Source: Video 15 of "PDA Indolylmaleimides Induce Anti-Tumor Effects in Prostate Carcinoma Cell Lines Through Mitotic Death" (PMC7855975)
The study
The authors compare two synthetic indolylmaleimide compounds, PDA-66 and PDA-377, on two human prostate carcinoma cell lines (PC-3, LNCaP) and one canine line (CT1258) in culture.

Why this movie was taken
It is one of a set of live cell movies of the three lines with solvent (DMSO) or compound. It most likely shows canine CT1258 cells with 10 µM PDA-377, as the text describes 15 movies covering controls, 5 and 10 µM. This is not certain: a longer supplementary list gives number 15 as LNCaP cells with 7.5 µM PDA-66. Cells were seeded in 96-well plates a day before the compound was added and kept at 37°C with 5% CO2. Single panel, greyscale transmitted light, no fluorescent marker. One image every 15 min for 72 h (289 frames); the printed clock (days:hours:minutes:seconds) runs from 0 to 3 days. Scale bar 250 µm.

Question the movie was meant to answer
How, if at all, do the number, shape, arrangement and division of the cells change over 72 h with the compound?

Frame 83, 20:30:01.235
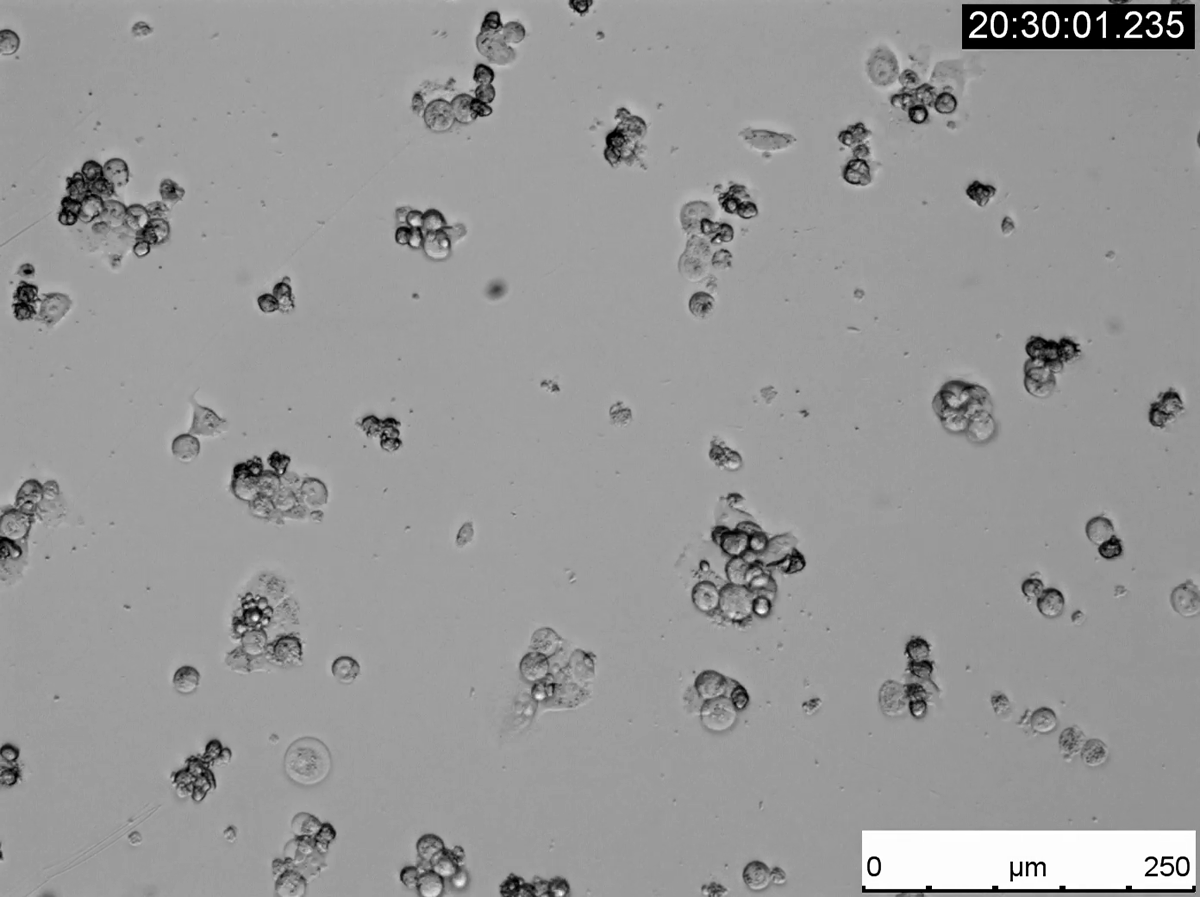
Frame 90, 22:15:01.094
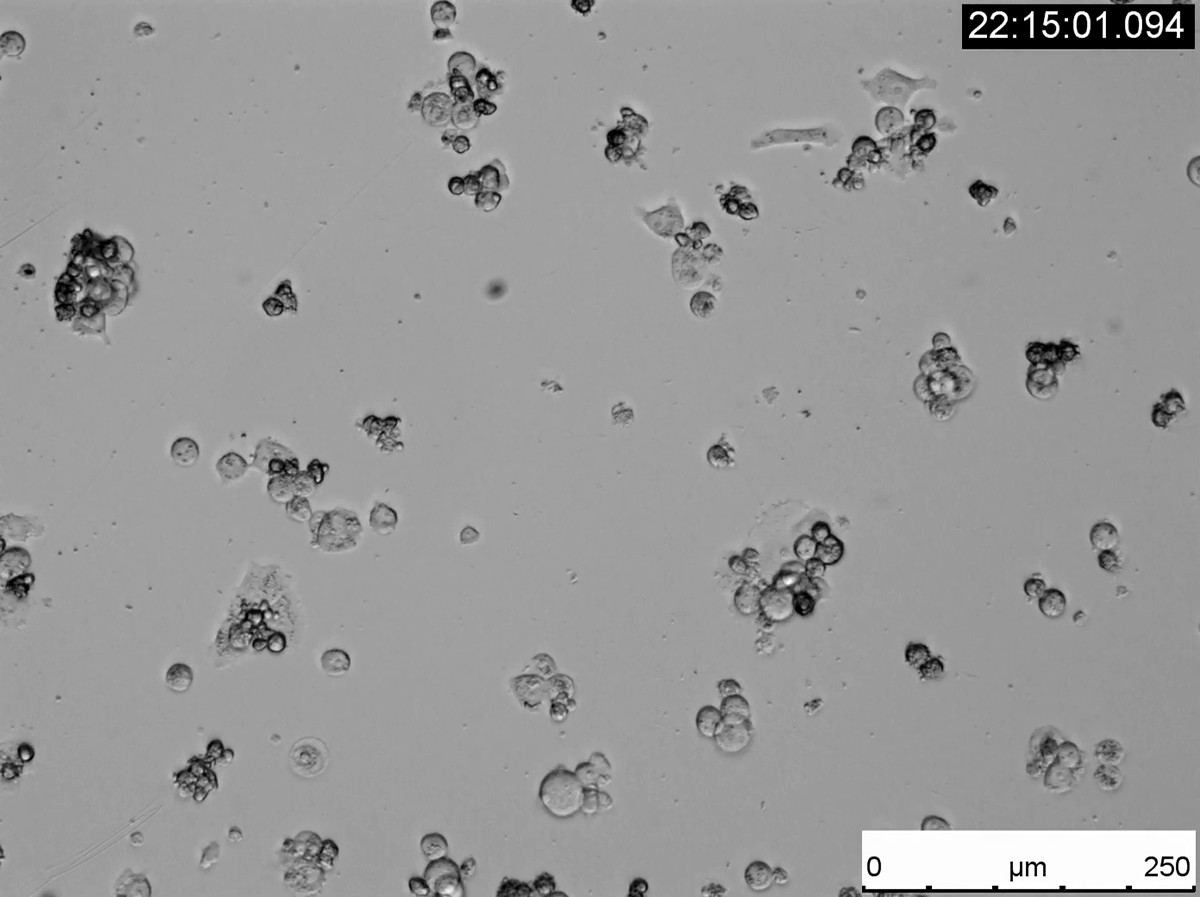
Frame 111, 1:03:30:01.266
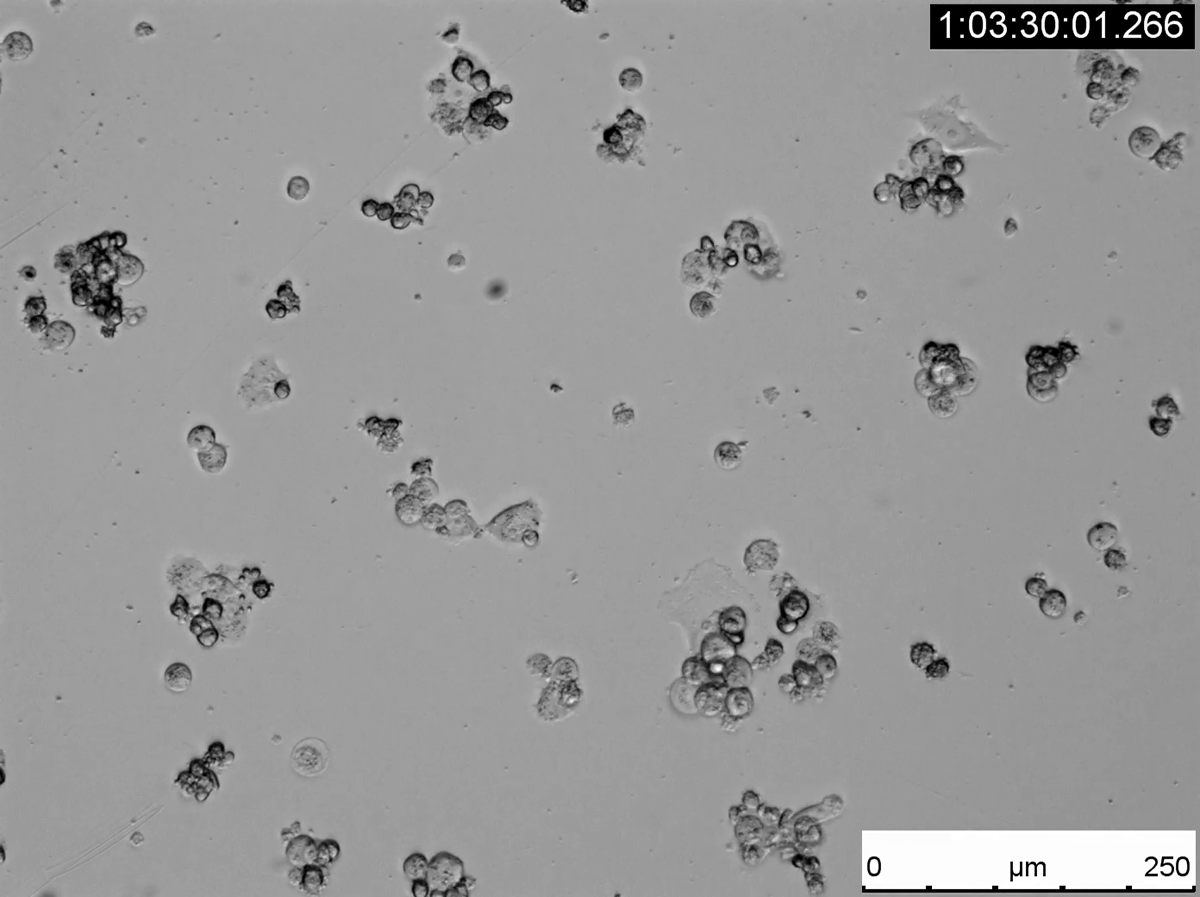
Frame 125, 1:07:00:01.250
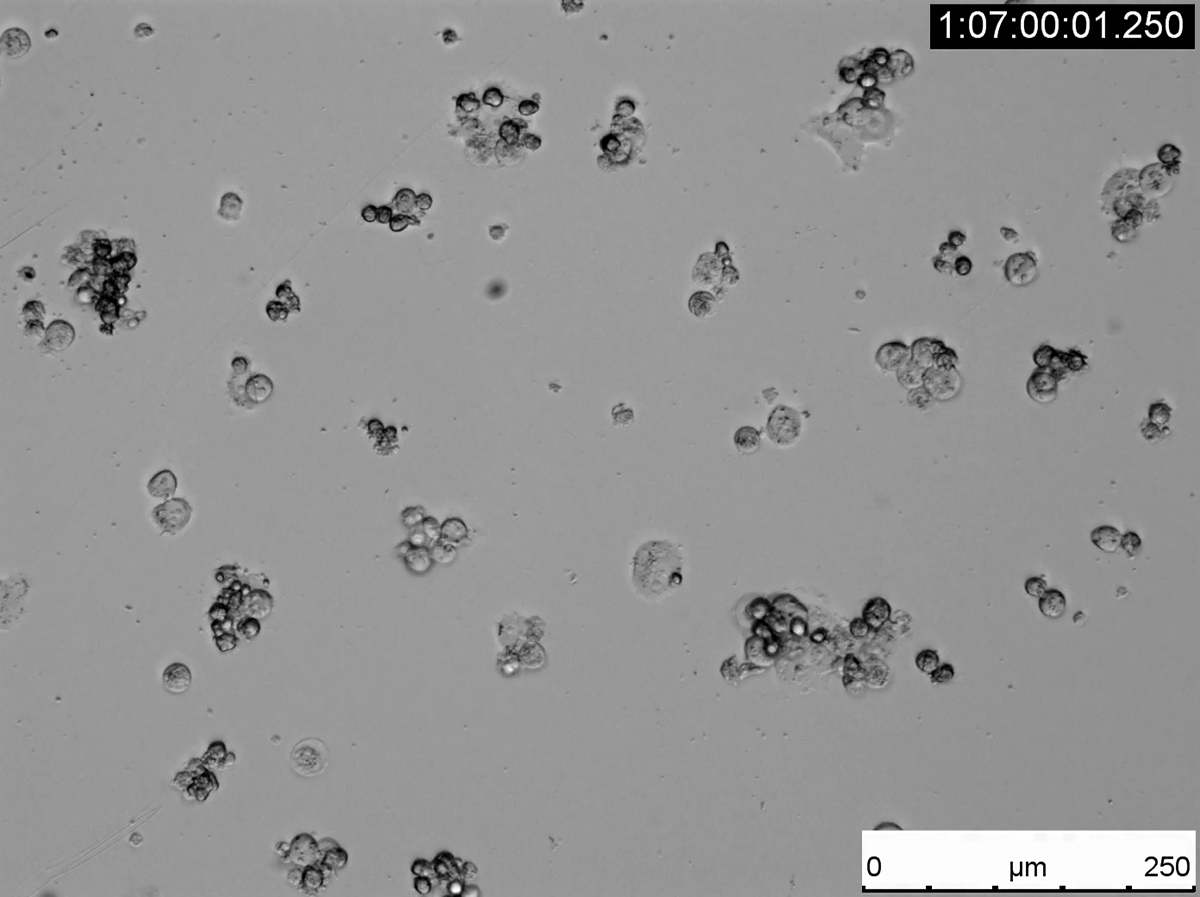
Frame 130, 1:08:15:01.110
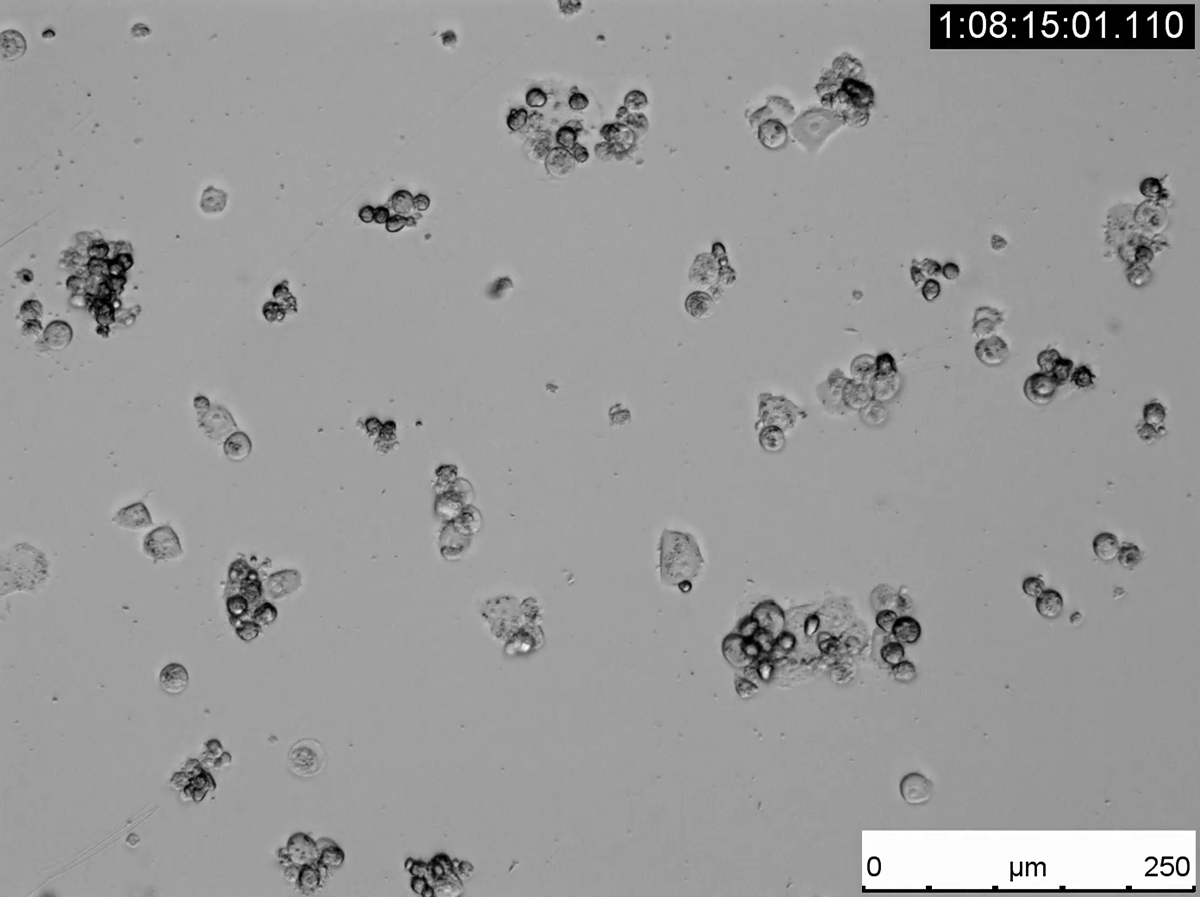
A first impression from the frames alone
A few spread cells appear to haul whole groups, including dead cells, and groups stall without them. Seen: moving groups usually show a thin sheet at a margin while round cells ride undivided. The upper-central group reverses direction. After the split near 54 h, the part with a sheet leaves while the rounded column barely moves. Several dark groups without sheets stay put for a day. Inference: aggregation is driven by a motile minority, so clump size reports traction and collection rather than proliferation or general stickiness. Which side carries the sheet may set the direction of the group.

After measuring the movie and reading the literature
Spread crawling cells gather and carry round cells
In a drug-treated culture of prostate cancer cells (probably dog CT1258), clumps with a flattened crawling cell usually move and most without one do not, and two moving clumps were seen to pick up round cells that had been sitting still and carry them off.

What is missing comes first. No ablation, traction or viability test can be made on this movie, no untreated control of the same line was measured, and stalling for a day was not secured because long-interval tracking matched poorly. What follows is association plus two observed events.

The field is steady. Over 2 h, clump motion rises with thin-sheet area: 6% of 82 samples with least sheet moved more than 10 um, against 76% of 71 with most. In 108 tiles scored blind to motion, 42 of 42 with a clear sheet were movers, and 14 of 53 without one were. At least three of the 42 are single spread cells, groups recur among tiles, and size was not controlled. The trend recurs in Video_14, unevenly in its middle classes.

The clearest event is in the upper-central group. A clump of about five or six round cells had moved about 4 um in 9 h. A group with a broad arc of lamella reached it at frames 177-178, the arc was next seen on the opposite side, and the group left with the round cells, shedding one remnant. It later covered 296 um net in 3.75 h. A second group, at lower right, also took in several stationary cells and moved off, but no sheet is clear at its margin. These are two events found by eye, not a census.

Steering holds in one of the two groups scored closely. In the upper-central group the arc lay on the side of the next displacement in 28 of 28 scorable 15-min steps, mean cosine 0.85; at 30 min one step, at the pick-up, was contrary, and the relation weakens to 0.37 by 2 h. In the central group, with several sheets, it is -0.29. Pooled, it is 0.07 at 15-30 min and 0.25 at 2 h. The arc also matches the preceding step, so lead and lag are not separated.

My reading, about 70% likely, is that spread cells supply traction and loosely attached round cells ride along. That is inference. The cargo may be dead or arrested in mitosis. Collection adds to clump size in the two events; its share against division or stickiness is unmeasured.

The paper's passages, Figure 1 and supplement report aggregation but not this route to it; Figures 2-6 were not opened. The nearest paper opened shows specialised cells pulling tumour aggregates together in 3D gel. What remains new is crawling pick-up and carriage on plastic in a drug-treated culture: a new case of a known kind.

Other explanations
1. Flow, drift or vibration: the clump later collected moved 4.2 um in 9 h while A moved 296 um in 3.75 h; under 3%. 
2. The sheet marks healthier or larger groups and is a correlate only: fits the mobility data, fits the 28/28 steps of A less well; about 20%; needs ablation. 
3. Segmentation or geometry bias: in A, blind scoring and NCC motion agree (0.87), but the sheet also matches the preceding step (0.73-0.75), so lead and lag are unresolved; about 5%. 
4. Contractile tethers draw clumps together: possible for some merges and not tested; does not explain A leaving with its load. 
5. Sheet side sets direction in every group: rejected by group B and the pooled data.

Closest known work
Nearest opened: PMC4366230 (passages). In 3D Matrigel, tumour aggregates merge through a few specialised cells, including multinucleated 'facilitators', that contract and pull a small aggregate to a larger one. Same: few active cells cause merging. Left as new: on plastic, in drug-treated cells, a crawling group picks up stationary round cells and carries them on. 
PMC8918985 (opened, passages): keratocyte leaders with substrate-detached followers are slightly, not significantly, slower. Same: spread leader with non-adherent followers; differs: fish epithelium, no collection. 
Abstracts only, not opened: PMC6364505 (Dictyostelium carrying stuck microparticles), PMC4607978 (3D tumour cluster coalescence by chemotaxis), PMC5338862 and PMC6590889 (coalescence helped by specialised cells or fibroblasts). Four queries in all, so absence of a closer paper is weak evidence.

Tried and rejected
Automated sheet-side v. motion: no useful direction signal; the mask takes pale round cells for sheet (mean cosine with my blind vector 0.55). Run on other movies returned nothing, rerun smaller. Universal steering rejected (group B). Long-interval tracking of static groups and of the left-behind column matched poorly, so stalling over a day is not claimed. Video_11 and Video_13 look like other lines; Video_7 grows dense and its line is uncertain, so no control was measured.

